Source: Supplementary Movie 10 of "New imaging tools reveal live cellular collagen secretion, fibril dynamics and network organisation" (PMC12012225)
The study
The authors tag the type I collagen α2 chain with the bright fluorescent protein mNeonGreen (mNG-Col1α2) and film its transport inside cultured human cells, its secretion and its deposition outside them.

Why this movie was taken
It is the control, without colchicine, for an experiment using that microtubule polymerisation inhibitor in Saos-2 human osteosarcoma cells. Live Airyscan confocal imaging, single panel. White: microtubules stained with SiR-tubulin. Green: mNG-Col1α2, including collagen-containing carriers. Yellow rings: objects detected by TrackMate software; red lines: their computed tracks. These are overlays, not fluorescence. One two-channel frame every 412.88 ms, 60 frames, about 24 s in total. No clock is printed. Scale bar 10 µm.

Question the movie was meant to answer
How do the collagen carriers behave over time, and how do their positions and paths relate to the microtubules, when no colchicine is added?

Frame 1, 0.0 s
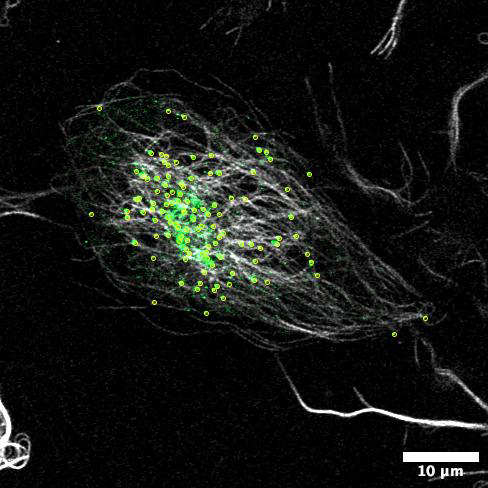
This Saos-2 cell, a bone-derived tumour cell, makes type I collagen and ships it out. In collagen-producing cells generally, two α1 chains and one α2 chain fold into procollagen in the ER. The procollagen then passes through the Golgi and leaves in membrane carriers, which kinesin and dynein can haul along microtubules. Colchicine blocks microtubule assembly, so this untreated cell sets the baseline: how carriers move, and whether their paths follow the tracks, when the tracks are present.

The cell has an intact, dense microtubule array, with SiR-tubulin filaments crossing the cell body, curving along its margins and converging into a tapered end. mNG-Col1α2 is concentrated in an irregular central cluster where the filaments are crowded, probably the Golgi region with some surrounding ER, though no organelle marker confirms this. Discrete collagen puncta lie scattered around it, becoming sparser toward the periphery, as expected if carriers spread out from a central source, although some could be ER exit sites or endosomes. Many puncta overlap filaments, but in so dense a mesh overlap alone does not show attachment. No tracks are drawn yet, so direction and speed are unknown, and rings over little visible signal may be false detections.

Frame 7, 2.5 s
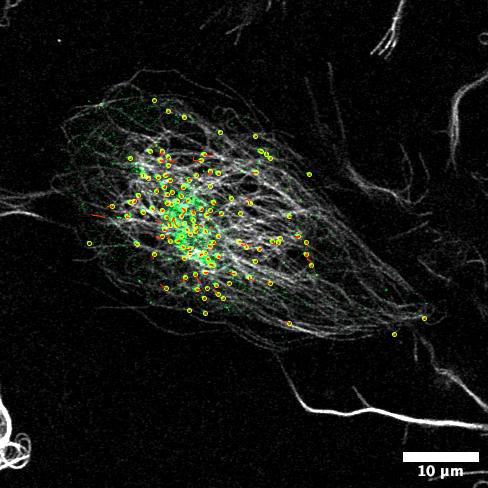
The cell's collagen puncta now split into slow and fast behaviours, as expected if carriers alternate between pausing or tethering and short motor-driven runs. Most barely leave their starting positions: a small group near the upper cell edge stays almost fixed, and many central tracks are short and convoluted. In that crowded centre, some of the wandering may come from TrackMate linking neighbouring puncta.

A few tracks are more directed. On the side opposite the taper, one peripheral object lingers, then heads inward from about 0.8 s. Its drawn track ends at 1.7 s, but a detection and then a clearly visible mNG-Col1α2 punctum lie farther along the same line by 2.5 s, so the run probably covers about 3 µm at close to 2 µm/s and does carry collagen. Such speed suits motor transport, probably dynein if microtubule plus ends face outward here. An inward collagen carrier could be travelling from an ER exit site to the Golgi; in other cells dynein drives that step, with carriers moving at 0.2–3.1 µm/s [PMC4021352].

Another object appears by 1.7 s and advances less than 1 µm along the lower microtubule bundle toward the tapered end. Traffic is therefore not simply outward. The microtubule array and central collagen pool keep their layout, so whole-cell drift does not explain these runs.

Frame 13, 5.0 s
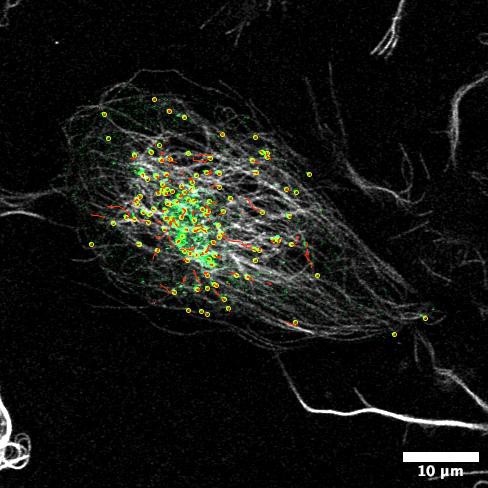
The cell is moving collagen both ways between its central pool and its periphery, as expected when opposing motors share one microtubule network. Between the pool and the taper, one object covers about 2 µm away from the pool, alongside a dense filament bundle. Another on the taper side barely moves until about 4.1 s, then advances just over 1 µm by 5.0 s. That switch from pause to run probably reflects motor engagement or release of a tether. On the opposite side, a second object runs about 2 µm inward between 2.5 and 3.3 s, near the earlier inward run, which supports dynein-like traffic there.

The object on the lower bundle advances under 1 µm toward the taper by about 3.3 s, then stops on its filament. The group near the upper margin stays put, so intact microtubules do not keep every carrier moving. The longer paths mostly run parallel to nearby filaments, better evidence for guidance than overlap alone. The central pool shows no obvious depletion, and no release from the cell can be identified.

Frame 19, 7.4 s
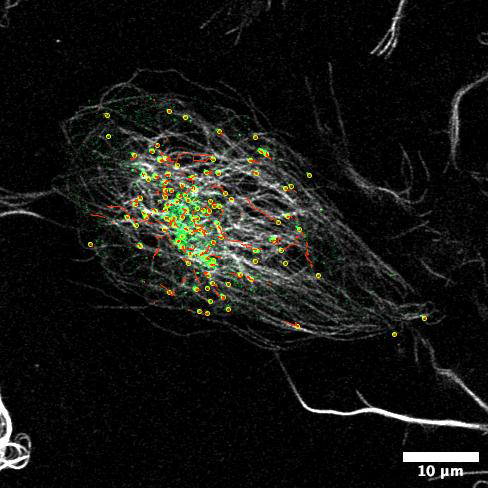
The cell keeps a few collagen-associated objects on sustained runs while most stay put, so an intact microtubule array permits long transport without engaging every carrier. The clearest runner leaves the central pool toward the taper side, adding roughly 2.5 µm to its path at about 1 µm/s and following the slant of neighbouring filaments. That persistence is hard to explain by diffusion and suits kinesin, if plus ends face outward here; polarity is not labelled.

Farther toward the taper, two objects head the other way. One moves about 1.5 µm toward the pool at about 0.6 µm/s without turning back. The other carries visible mNG-Col1α2 and shifts about 2 µm inward at nearly 0.9 µm/s. Neighbouring detections could have been swapped where the two start, but they are well separated afterwards, so inward transport of collagen here is fairly secure. These could be ER-to-Golgi carriers or endosomes. The boxy track above the pool is weak evidence for a real reversal.

The object on the lower bundle is almost parked in this interval. Two of the brightest mNG-Col1α2 clusters outside the pool hardly move despite nearby filaments; they may be tethered carriers, ER exit sites or endosomes. Collagen content alone therefore does not predict movement. The central pool persists, with no identifiable secretion.

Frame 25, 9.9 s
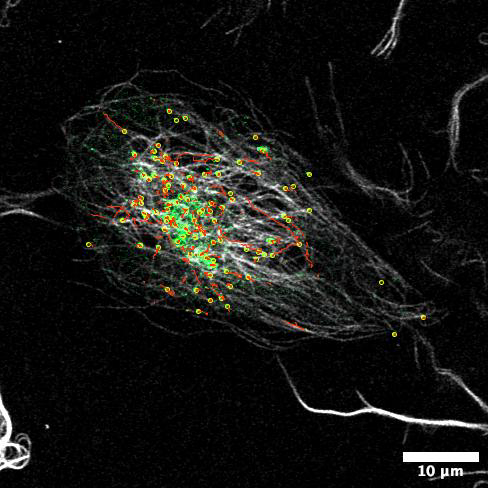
The cell again runs carriers both inward and outward at speeds suited to motors, as expected when opposing motors work on one intact microtubule array. At the cell margin opposite the taper, an almost stationary object starts moving at about 7.8 s and covers nearly 3 µm toward the central pool by 9.9 s, at about 1.4 µm/s. Its nearly straight path fits dynein if plus ends face outward here, although its mNG-Col1α2 signal is weak and it could be an endosome.

The earlier outward runner continues toward the taper for about 4 µm at roughly 1.5 µm/s, so it probably remains attached to a track. On the way it passes a collagen-bearing object that goes on inward by almost 2 µm, and its path meets that of another inward mover. The runner and its counterpart come within about 1 µm of each other near 8.7 s, so TrackMate may have swapped identities, but straight paths for both are the simpler reading. Opposing traffic therefore uses neighbouring or shared filaments here.

The object on the lower bundle wakes from its pause and steps about 1 µm toward the taper at roughly 0.7 µm/s before losing its detection after about 9.5 s; fading or leaving focus explains this as well as secretion would. The bright cluster near the upper margin and the central pool stay put, so many collagen-rich structures remain anchored or idle.

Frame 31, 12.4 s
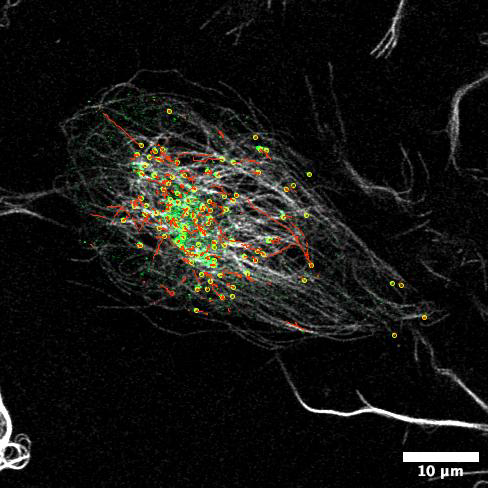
The cell keeps two motor-like runs going in opposite directions, so processive transport lasts for many seconds while the microtubules are intact. The inward runner from the margin opposite the taper adds almost 3 µm at about 1.2 µm/s and reaches the crowded filaments at the edge of the central collagen region. It has now covered about 6 µm since about 7.8 s without reversing, in uneven steps. Diffusion would rarely produce such a path, which strengthens the dynein reading, though its cargo is still uncertain.

On the taper side, the outward runner hesitates until about 10.3 s, then advances about 3 µm by 12.4 s, curving along neighbouring filaments. Since about 4.5 s it has travelled roughly 10 µm along one continuous track, averaging about 1.3 µm/s with only a brief pause. In other cells, secretory vesicles hauled by kinesins move at similar speeds, about 1.2 and 1.7 µm/s [PMC7710357]. Its route lies close to those of the objects that headed back toward the pool, so opposing traffic probably shares one filament bundle there, although identity swaps remain possible.

The bright cluster near the upper margin and the central pool remain in place. Several faint detections come and go, which cannot be read as secretion.

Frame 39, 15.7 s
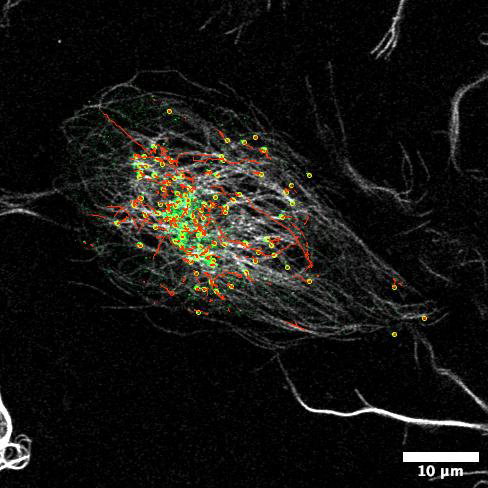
The cell now mobilises collagen that had seemed parked near the upper margin. One bright mNG-Col1α2 punctum separates from its stationary neighbour and moves roughly 2 µm away from the taper, along the slant of nearby filaments, at about 0.6 µm/s. So that cluster includes at least one carrier able to leave. It could be a carrier released from a tether, fission of a larger structure, or two neighbours only now resolved. Its strong signal ties directed movement to collagen better than several of the faint runners did.

At the far end of the outward runner's path, its drawn track turns a corner and stops at about 13.6 s, but traffic does not. From 13.2 to 14.9 s a visible mNG-Col1α2 punctum rounds the same corner and runs almost 4 µm back along the lower bundle, at over 2 µm/s, fast enough for dynein. It is probably the same carrier changing filament and direction, though the broken track leaves room for a different one.

The long inward run ends: it adds under 1 µm, then becomes indistinguishable among the crowded central tracks, as if it stalls or docks there. Other directed runs are scarce. The microtubule array and central pool persist, so these stops do not reflect loss of tracks.

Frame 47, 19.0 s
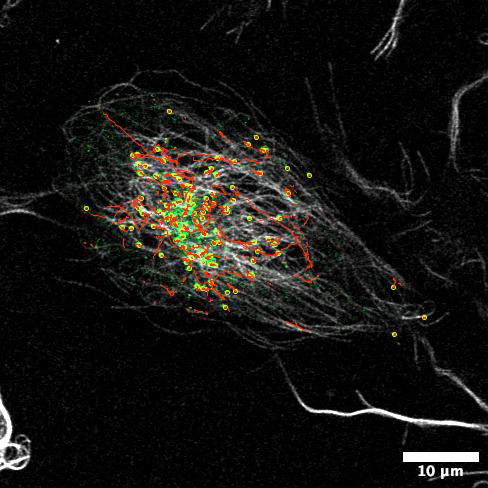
The cell is in a relative lull on an intact microtubule array: away from the pool, directed runs are several times scarcer than between 5 and 10 s, and most moves are short, interrupted steps. The bright mNG-Col1α2 punctum that left its neighbour near the upper margin does not keep going; it hovers, then slips back by roughly half a micrometre. Its departure was therefore a short excursion rather than the start of sustained transport, perhaps because opposing motors pull on it or because it caught on a nearby filament or membrane.

The lull is not complete. From about 18.2 s an object between the pool and the taper runs inward about 2 µm in 0.8 s, along a filament pointing at the pool, so motors can still engage quickly. At the margin opposite the taper, another seems to work inward by 1–2 µm at about 0.5 µm/s, but nearby detections make a linking error possible. Farther toward the taper, one advances only about 1 µm before its detection is lost.

Other bright puncta outside the pool barely move, and the pool persists. A few peripheral microtubules shift or bend, notably at the tapered tip, yet the array remains, so missing tracks do not explain the lull. No secretion can be identified.

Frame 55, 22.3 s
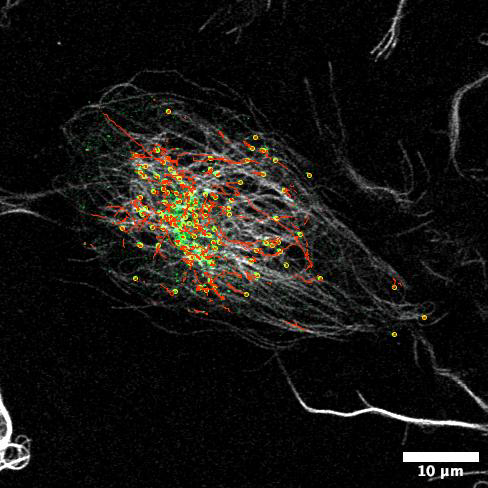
The cell resumes directed traffic on its intact microtubule array, so the lull looks like reduced motor engagement on a working network. The fast inward object between taper and pool adds about 2 µm by 20.2 s, almost 4 µm in all at nearly 2 µm/s, then stops short of the pool. Between the pool and the upper margin, one object moves roughly 1.5 µm toward the taper by about 21.1 s, then stalls. It retraces a path along which an earlier object had crept about 4 µm the opposite way at only 0.35 µm/s, roughly parallel to the filaments, so some bundles probably carry traffic in both directions. Below the pool, another advances about 1.5 µm toward the taper at about 0.5 µm/s.

Near the upper margin, an object that had waited for several seconds darts almost 2 µm away from the taper in about 0.8 s late in the interval, a motor-like pause-and-run. The carrier that made the excursion slips back another half micrometre or so toward its still stationary neighbour, as competing motors or an elastic tether could produce.

Most other puncta stay put. The pool persists; overlaid tracks obscure its brightness, so depletion or secretion cannot be judged.

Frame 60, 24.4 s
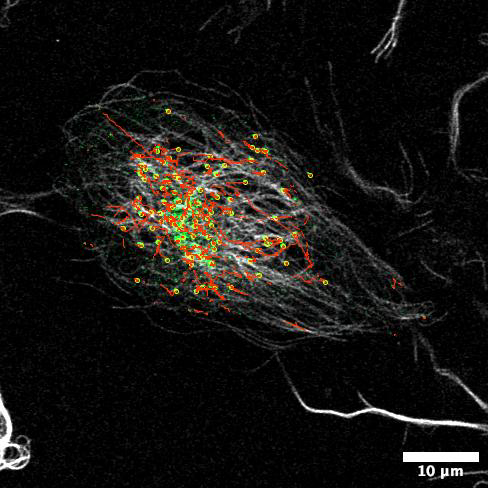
The cell ends the recording with intact tracks and still mixed traffic. Below the central pool, the object that had advanced toward the taper waits until about 22.7 s, then appears to go back roughly 2 µm by 23.9 s, reaching about 1.5–2 µm/s and closely retracing its path. A fast return along the same line suits a motor switch on one microtubule bundle, though nearby detections could have swapped identities. Farther out, an object creeps just under 1 µm toward the taper at about 0.4 µm/s.

Near the upper margin, the collagen-bearing carrier that made the excursion slips back a further 0.8 µm or so and settles within about 1 µm of its stationary neighbour, close to where it had separated. Its round trip fits an elastic tether or opposing motors better than free release. Another detection then appears behind it on the same line. The object that had darted away from the taper either joins the bright cluster or loses its detection. Detections at the tapered tip vanish, but they carried little visible collagen signal, so this is not evidence of secretion.

Over 24 s, then, this untreated cell gives a baseline of many nearly stationary objects and a few runs in both directions, mostly aligned with nearby filaments. Without the colchicine comparison, this movie alone cannot prove that those runs require microtubules.

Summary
This Saos-2 cell makes procollagen, concentrates it in a central pool (probably Golgi with surrounding ER) and moves some of it through a dense microtubule array. In other cells, kinesin and dynein power such transport; neither motor is labelled here. At 0.0 s, mNG-Col1α2 puncta surround the pool and thin out toward the periphery. By 5.0 s, short runs both toward and away from the pool stand out among many nearly stationary objects. From about 4.5 to 12.4 s, one object runs roughly 10 µm toward the taper at about 1.3 µm/s. From 7.8 to 12.4 s, another covers about 6 µm inward at about 1.3 µm/s, while collagen-bearing objects on the taper side also move inward. From 13.2 to 14.9 s, a visible collagen punctum at the end of the outward path runs almost 4 µm back. A bright punctum leaves a seemingly parked cluster near the upper margin by 15.7 s, then drifts back. Directed runs become scarce between about 12 and 19 s, but a fast inward run at 18.2–20.2 s and an apparent reversal just before the end show that the network still works. The array and pool persist throughout; no secretion can be identified.

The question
The movie answers partly. It shows mixed behaviour clearly: a typical object shifts only about 0.2 µm in 1.7 s, while a few make directed runs at 1–2 µm/s. Inward runs are at least as common as outward ones in this cell, although the authors' caption stresses movement toward the periphery. Inward carriers could be ER-to-Golgi traffic, which dynein drives in other cells at 0.2–3.1 µm/s [PMC4021352], or endosomes; the outward speed matches kinesin-hauled secretory vesicles elsewhere [PMC7710357]. Directed runs lie closer to the local filament direction (typically within 15°) than the same directions placed elsewhere in the cell (about 25°). This supports guidance, but the array is so aligned that part of the match is expected by chance, and the mesh is too dense to assign a carrier to one microtubule. Several fast objects carry weak mNG-Col1α2 signal, and central tracks may swap identities. Drawn tracks accumulate, so their density at 24.4 s does not mean more traffic. In the movie that appears to be the colchicine counterpart, with few microtubules left, directed runs are about eight times rarer (0.6% of short track segments against 4.5% here). That supports microtubule dependence, with one cell in each condition.

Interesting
First, the bright punctum near the upper margin leaves its stationary neighbour by 15.7 s, then returns to within about 1 µm of it by 23.5 s. It may be elastically tethered or pulled by opposing motors. Confidence in the excursion is moderate, in the mechanism low. Faster imaging with ER-exit-site and endosome markers, plus dynein or kinesin inhibition, would help.

Second, opposing tracks share nearly one curved route on the taper side (5–12 s), and a path above the pool is used first inward, then outward (22.3 s). Some bundles may serve as preferred two-way routes, perhaps through stable or modified tubulin. Confidence is moderate, given possible identity swaps. Sparse photoactivated collagen, then acetylated-tubulin staining of the same cell, could test this.

Third, the tapered end has aligned microtubules but little collagen signal throughout, so tracks alone do not set where carriers go. Polarity or docking sites might. Confidence in the asymmetry is fairly high for this focal plane, low in the cause. Volumetric imaging, EB3 comets and a secretion assay could test it.

